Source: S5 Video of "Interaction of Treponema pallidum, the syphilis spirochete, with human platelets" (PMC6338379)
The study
The authors mix live T. pallidum subsp. pallidum, the syphilis spirochete (harvested by testicular extraction at about 5% oxygen), with fresh platelets from healthy donors. They use darkfield video microscopy and flow cytometry to study whether and how the two associate, and measure the shape and motion of the bacteria.

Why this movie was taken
It belongs to the motility analysis, in which treponemes in contact with platelets and treponemes not in contact are compared in the same field. Single panel, greyscale darkfield, 1000x, no stain or fluorescent marker: brightness is scattered light. According to the caption, one treponeme, described as approaching cell division, is on a spread (fully activated) platelet, and a second, not interacting with a platelet, is at the bottom of the frame. The other bright dots and small objects are not identified. The printed bar is 10.04 µm. No clock is printed; the frame interval and co-incubation time are not stated, and many frames of the file are repeats.

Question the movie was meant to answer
How does each of the two treponemes move, including any rotation about its long axis, and does their motion differ?

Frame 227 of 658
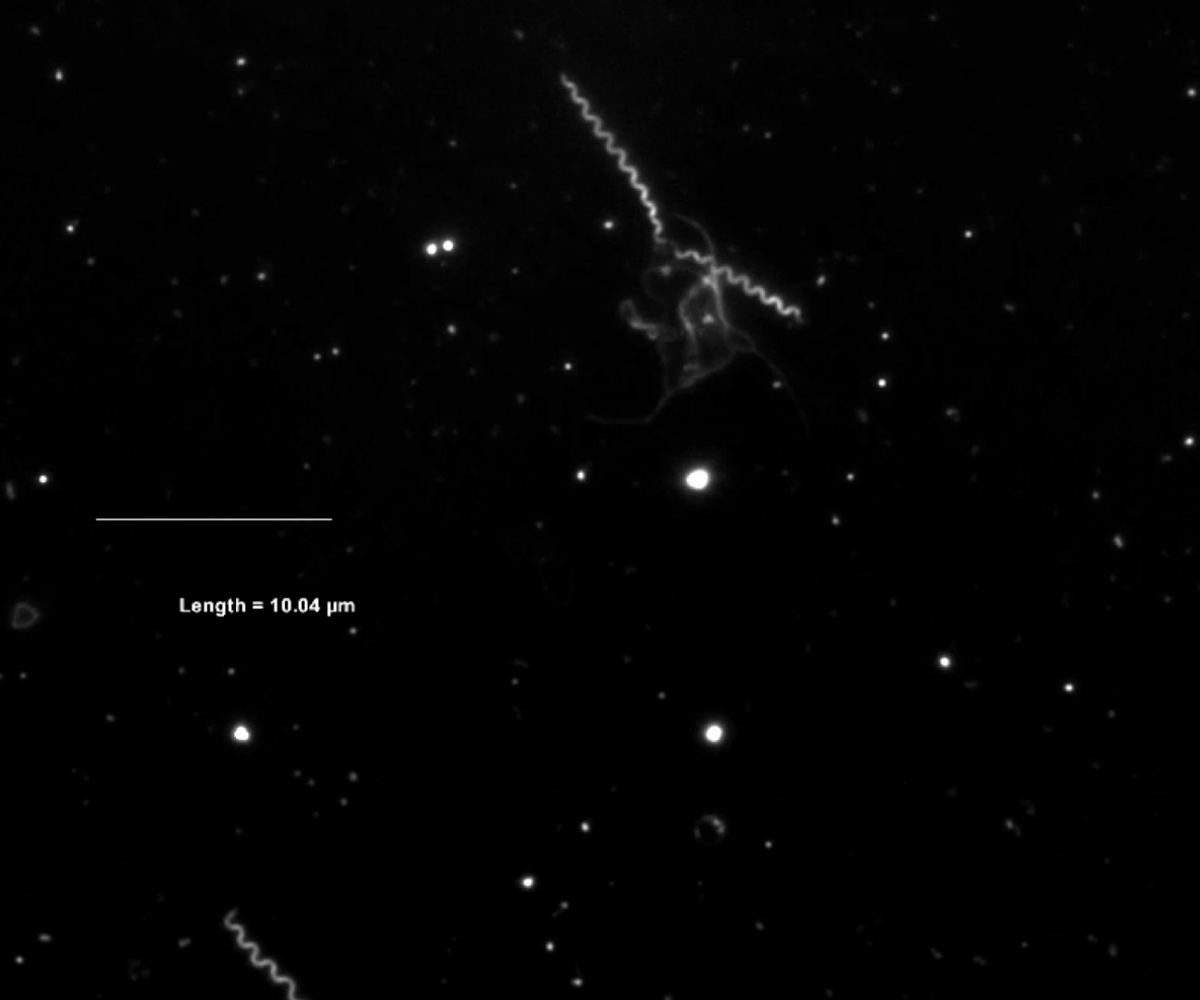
The system is two syphilis spirochetes, one in contact with a human platelet and one not. *T. pallidum* is known to swim with periplasmic flagella: motors near each pole turn filaments wound around the cell cylinder beneath the outer membrane, so the whole wavy body rotates and bends. Free in thin fluid it mostly spins or flexes with little net travel, needing viscous or gel-like surroundings, or something to grip, for traction. The movie tests whether platelet contact changes this motion.

The platelet is fully activated: it has flattened into a thin, weakly scattering sheet, its folds and edges outlined, and sends out long, fine filopodia. The dividing treponeme lies across its upper margin, with much of both arms extending beyond it. The arms, roughly 8 and 6 µm, meet at an angle at a dim, thin junction. That fits two daughters still joined at a division site, though a bend out of focus would also dim there. Both arms keep regular waves, so the cell body looks intact.

The second treponeme shows about 4.5 µm before the frame cuts it off, with similar waves and no platelet beside it. One still cannot show rotation: that needs crests travelling along the body, or bending, in later frames. Nor can overlap alone prove attachment.

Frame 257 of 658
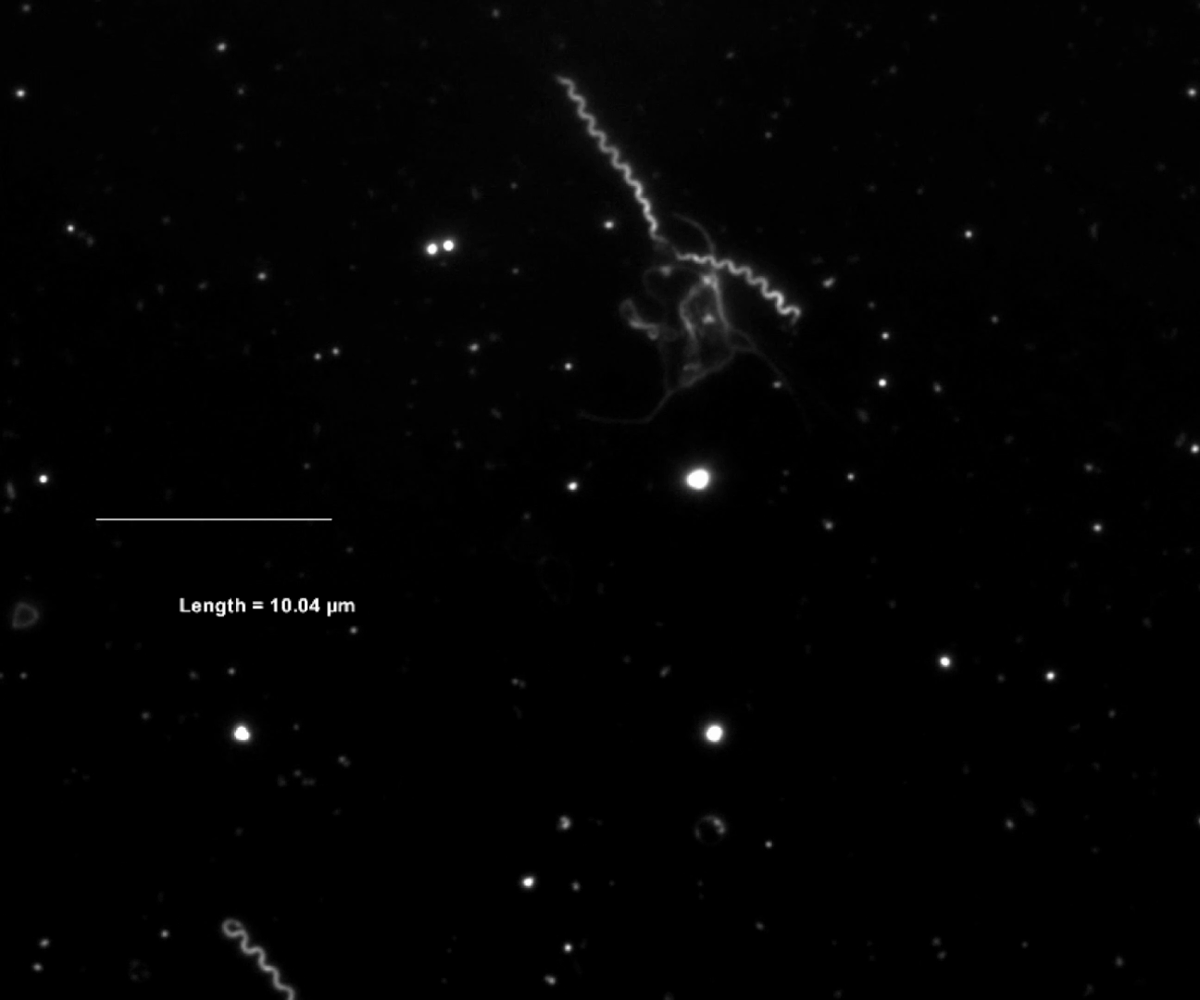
Both treponemes drive waves along their bodies without travelling, so platelet contact has not stopped the dividing cell's motility. In the arm beyond the platelet, wave crests run steadily from the free tip toward the division link, nearly two wavelengths in this interval. In the arm on the platelet they also run from its own free tip toward the link, about one wavelength, and so head the opposite way. This fits flagella in each half turning a helical body, though bending waves would look alike in projection. If the waves give thrust, as in other spirochetes (PMC7225975), each half would push outward and the two would oppose each other.

The inner end of the outer arm swings in and out by about 0.7 µm, roughly once per passing wave, as a bent end would if it cranked around the axis. The platelet-side arm bows into a shallow arc late. The link stays thin and dim, and the platelet's folds hold still, so they are not pulling the cell.

The free treponeme curls its visible end from an open tip into a ring about 0.7 µm across, while its crests shift only about a third of a wavelength away from that tip. A partial turn or slight axial slide could do this. Neither cell drifts like the small jittering particles, so both are probably held somewhere; the free cell's other end is out of view.

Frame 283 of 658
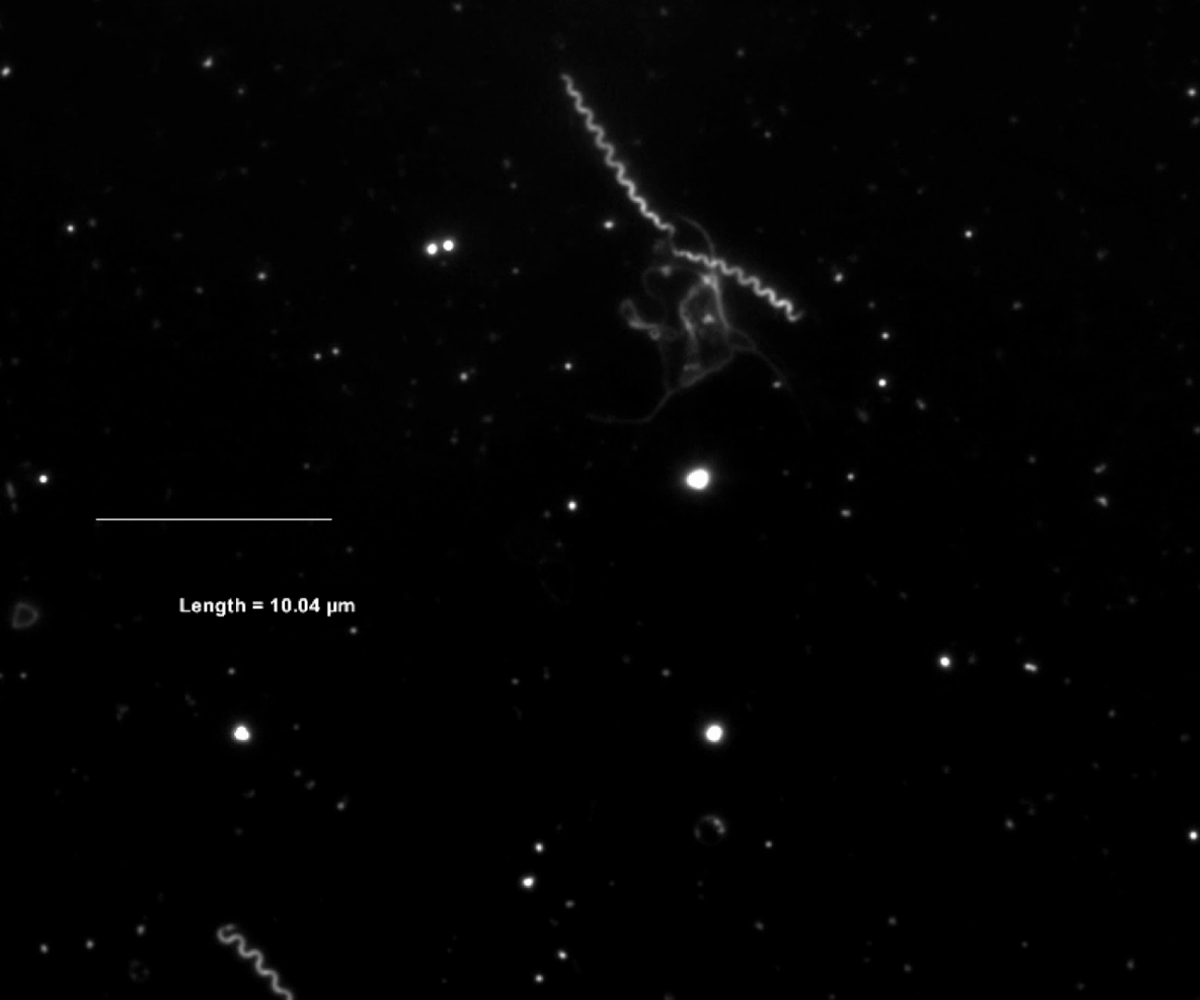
The dividing treponeme keeps opposing waves running in its two halves. Crests travel from each free tip toward the division link, nearly two wavelengths in the arm beyond the platelet and about one and a half in the arm on it. The inner end of the outer arm swings about 0.7 µm toward its partner, returns, then swings in again, keeping time with the waves in its own arm. That fits a bent body cranking around its long axis better than an independent side-to-side flex. The platelet-side arm straightens and bows again with its own waves, so each half is probably turned by its own flagella, with the link bending between them.

The platelet's folds stay fixed, so they are probably not pulling the cell.

The free treponeme holds its ring for most of the interval while its crests creep away from the curled tip. It then opens the ring into a hook as the crests move back by a fraction of a wavelength. The ring is thus a reversible shape, and opening goes with a reversed wave shift: a partial turn one way and then the other, or a short slide, would explain it. Neither cell travels, so contact alone does not explain the lack of progress.

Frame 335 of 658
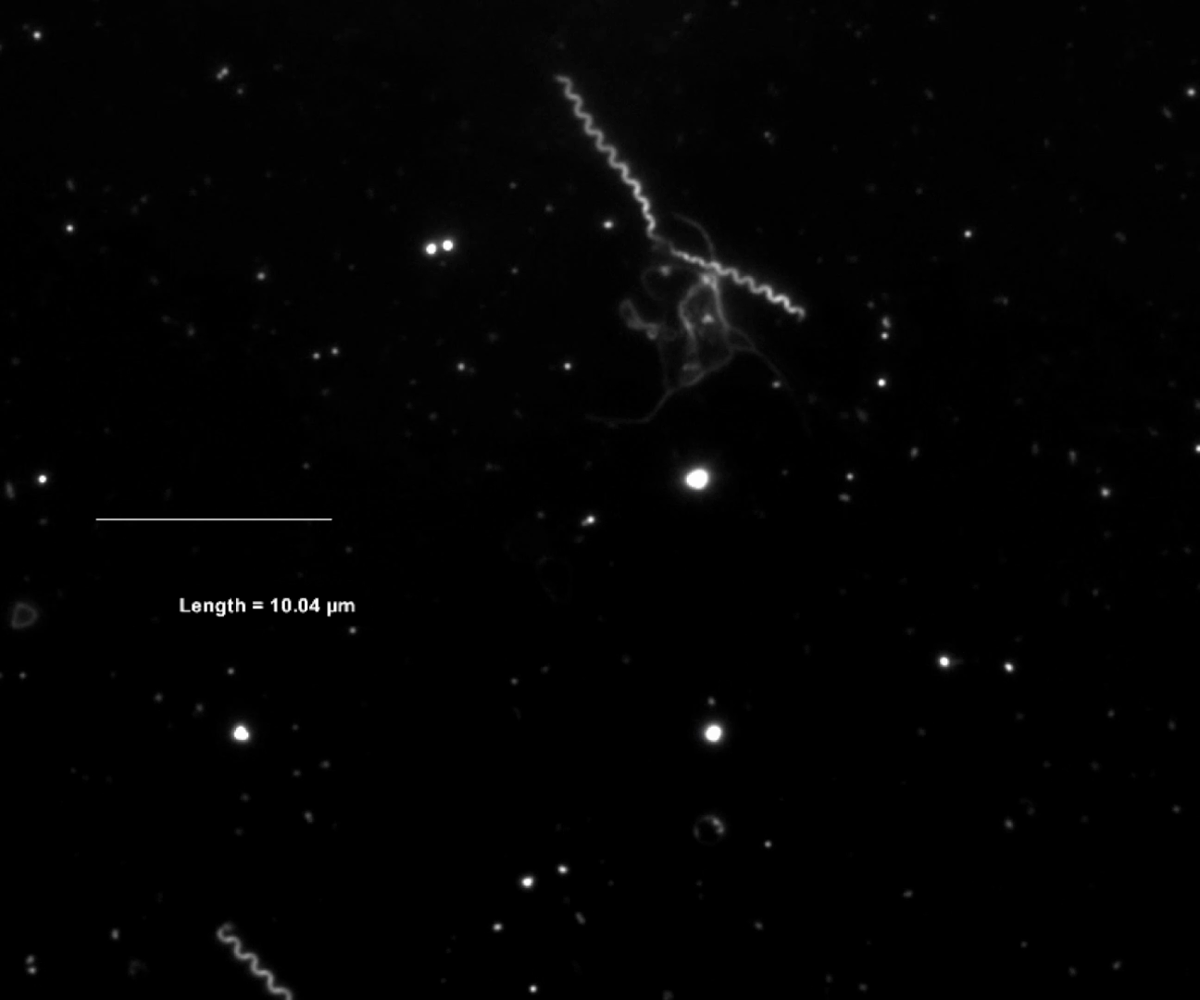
Both treponemes repeat their movements in place. In the dividing cell, about three wavelengths pass down the arm beyond the platelet and about two down the arm on it, all toward the division link. The inner end of the outer arm swings in and out about once per passing wave, by roughly 0.7 µm, and ends out at a sharp angle to its partner. The platelet-side arm alternates between straight and bowed in time with its own slower waves. The halves therefore run at different rates and in opposite directions along the cell, which a flexible link must absorb. Separately driven flagella in two daughters would produce this.

The free treponeme opens its end, recloses it into a ring and opens it again. Its crests shift away from the tip as the ring closes and back as it opens, by about a third of a wavelength. Its movement is therefore a back-and-forth partial turn or short slide, unlike the steady one-way waves in the dividing cell.

Neither cell travels, and the platelet's folds and filopodia stay still, so contact permits wave motion without visible pulling by the platelet.

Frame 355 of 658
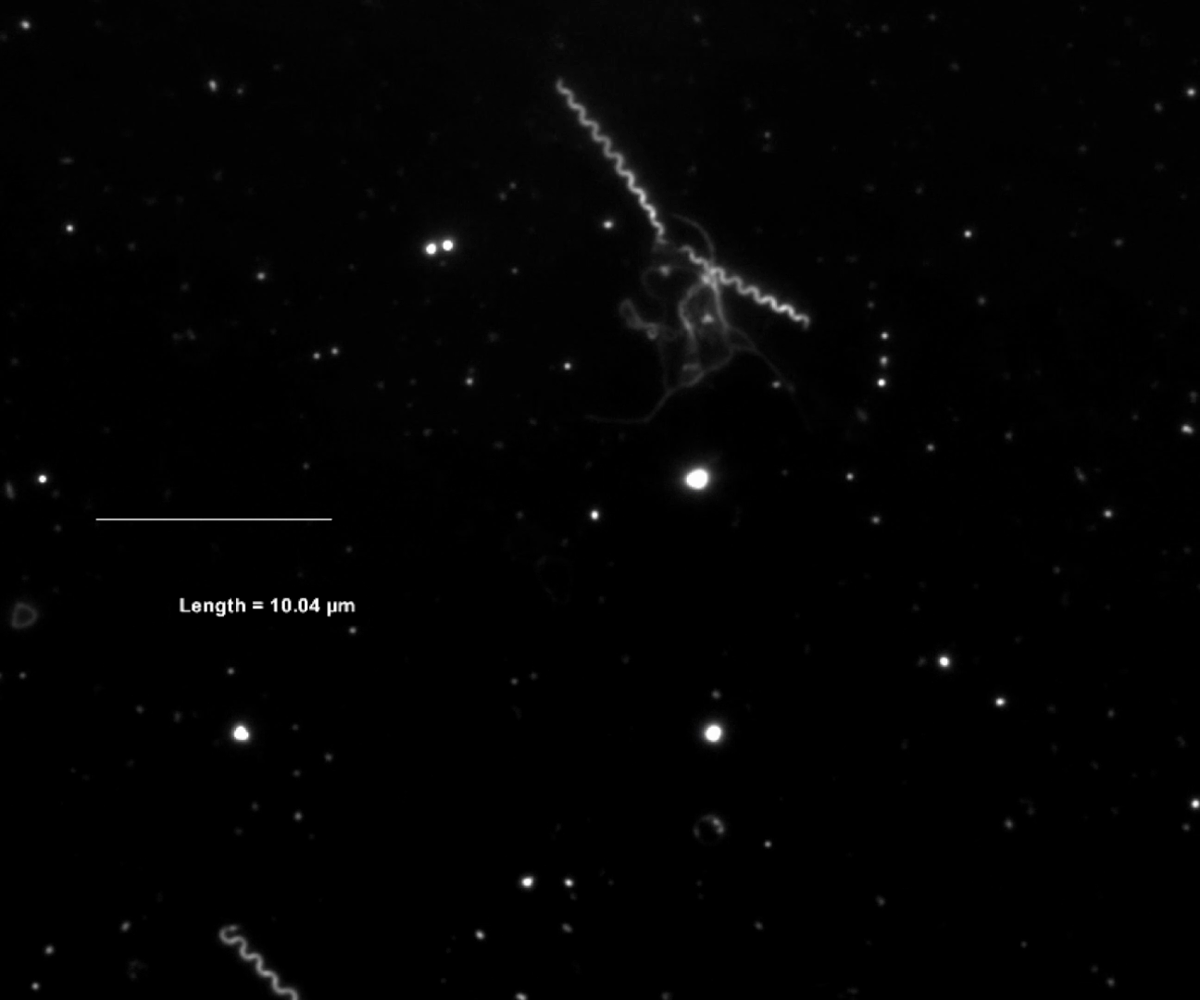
The dividing treponeme passes another one and a half wavelengths down its outer arm toward the division link, and that arm's inner end makes one full swing of about 0.7 µm, in and back out. Its last waves curve one way when in and the other way when out, as a bent body turning about its long axis would appear. The sharper angle seen at the start was therefore a phase of the movement, not a lasting change.

The waves in the arm on the platelet advance only about half a wavelength in the same time, also toward the link. This arm bows less and its free tip shifts by up to about 0.4 µm. The unequal wave progress fits separate drive of the two halves. The platelet's folds and filopodia hold still.

The free treponeme opens its hook until the end is nearly straight, then curls it almost closed again. Its crests move back toward the tip during opening and away from it during closing, as before. It thus reverses within the interval while the dividing cell's waves keep one direction. The two cells differ in how they turn, but neither travels, and one cell of each kind cannot assign that difference to platelet contact.

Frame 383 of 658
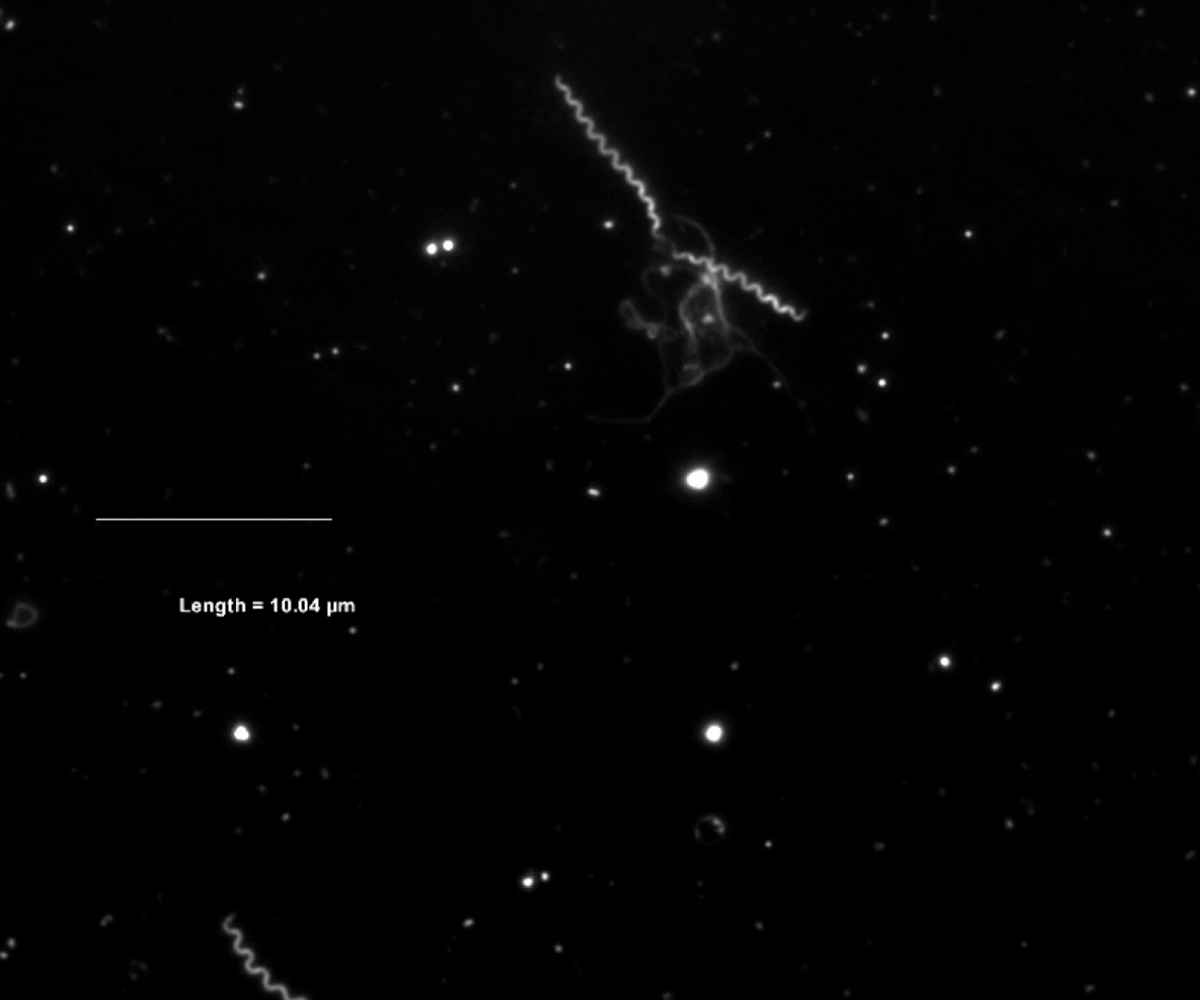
The dividing treponeme cycles regularly at its division site. The inner end of the outer arm moves in, out with a curved end, in, and out again by about 0.7 µm, while nearly two wavelengths pass down that arm toward the link. One swing per wave fits a bent, turning body. About two wavelengths also pass down the arm on the platelet, again from its free tip toward the link, and its bowing follows its own waves. The opposed waves would push the two halves apart if they generate thrust, which may be one reason the joined pair makes no progress. Wave direction is clear, but true rate is not, because the frame interval is unknown, and projection alone does not give the helix's handedness.

The free treponeme closes its hook into a ring, holds it, then unwinds it into a nearly straight, wavy end, reaching about 0.3 µm farther out. Its crests move back toward the tip by over a third of a wavelength as it unwinds. Tip and waves shift together, so partial turning or slight sliding could both contribute.

The platelet stays still, and neither cell makes sustained progress.

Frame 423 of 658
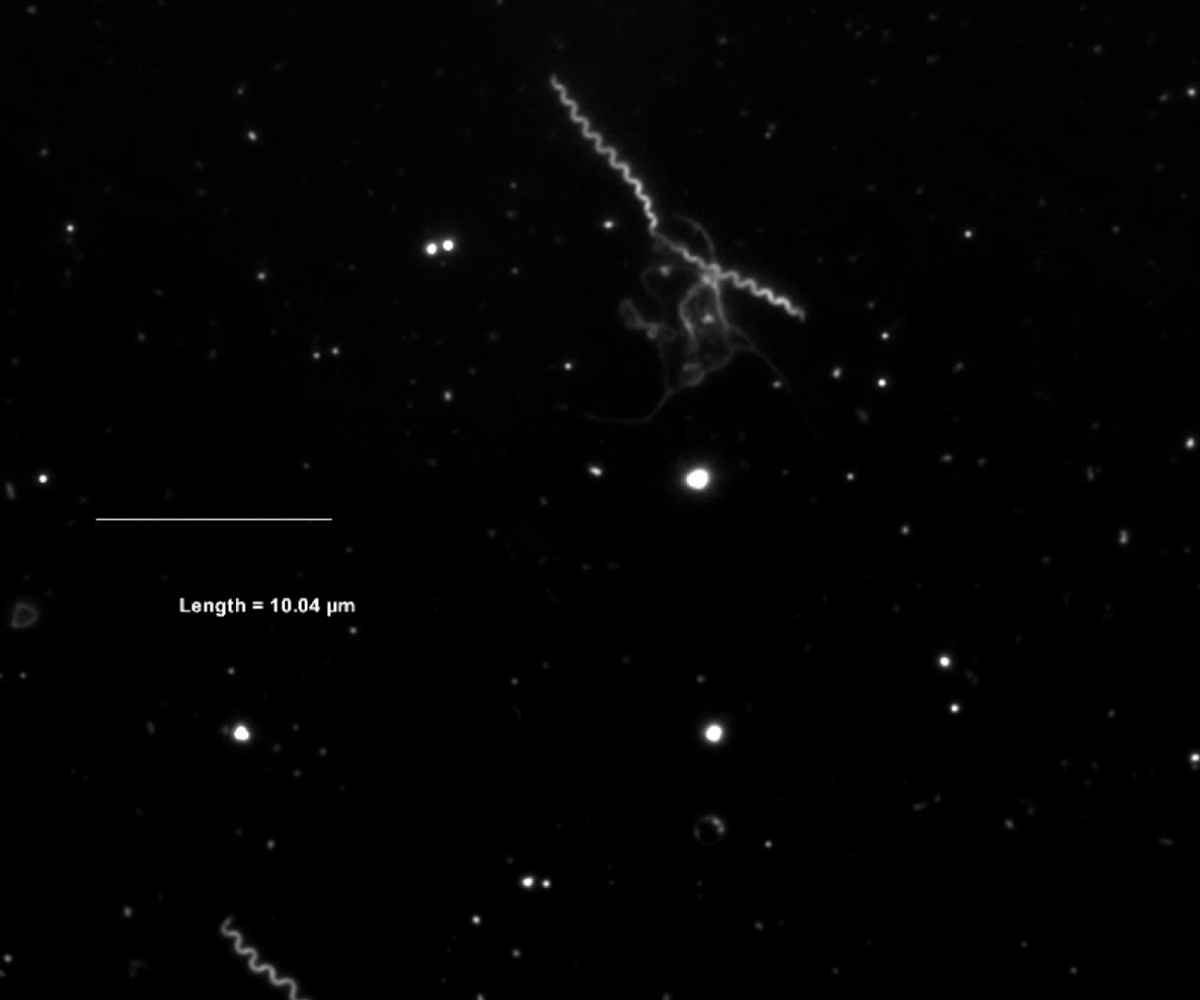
The dividing treponeme now shows the link between its halves most clearly: at the end, a thin strand of about 1 µm runs unbroken from the inner end of the outer arm into the arm on the platelet. This strengthens the reading of two joined daughters; earlier gaps were probably the strand tilting out of focus or scattering too little light. Nearly three wavelengths pass down the outer arm toward the link, and its inner end swings in and out three times by about 0.7 µm. Its far tip drifts slowly sideways by about 0.3 µm, so that tip is not rigidly fixed. About two and a half wavelengths pass down the platelet-side arm toward the link from the other side. The strand must therefore join two bodies whose waves oppose each other, so it probably bends or swivels easily.

The free treponeme curls its nearly straight end through a hook into a ring, holds it, then reopens it. Its crests again shift away from the tip on closing and back on opening. Neither cell travels, and the platelet's folds stay still. Late in the interval a small particle appears on the arching filopodium beside the link and moves along it, probably caught there.

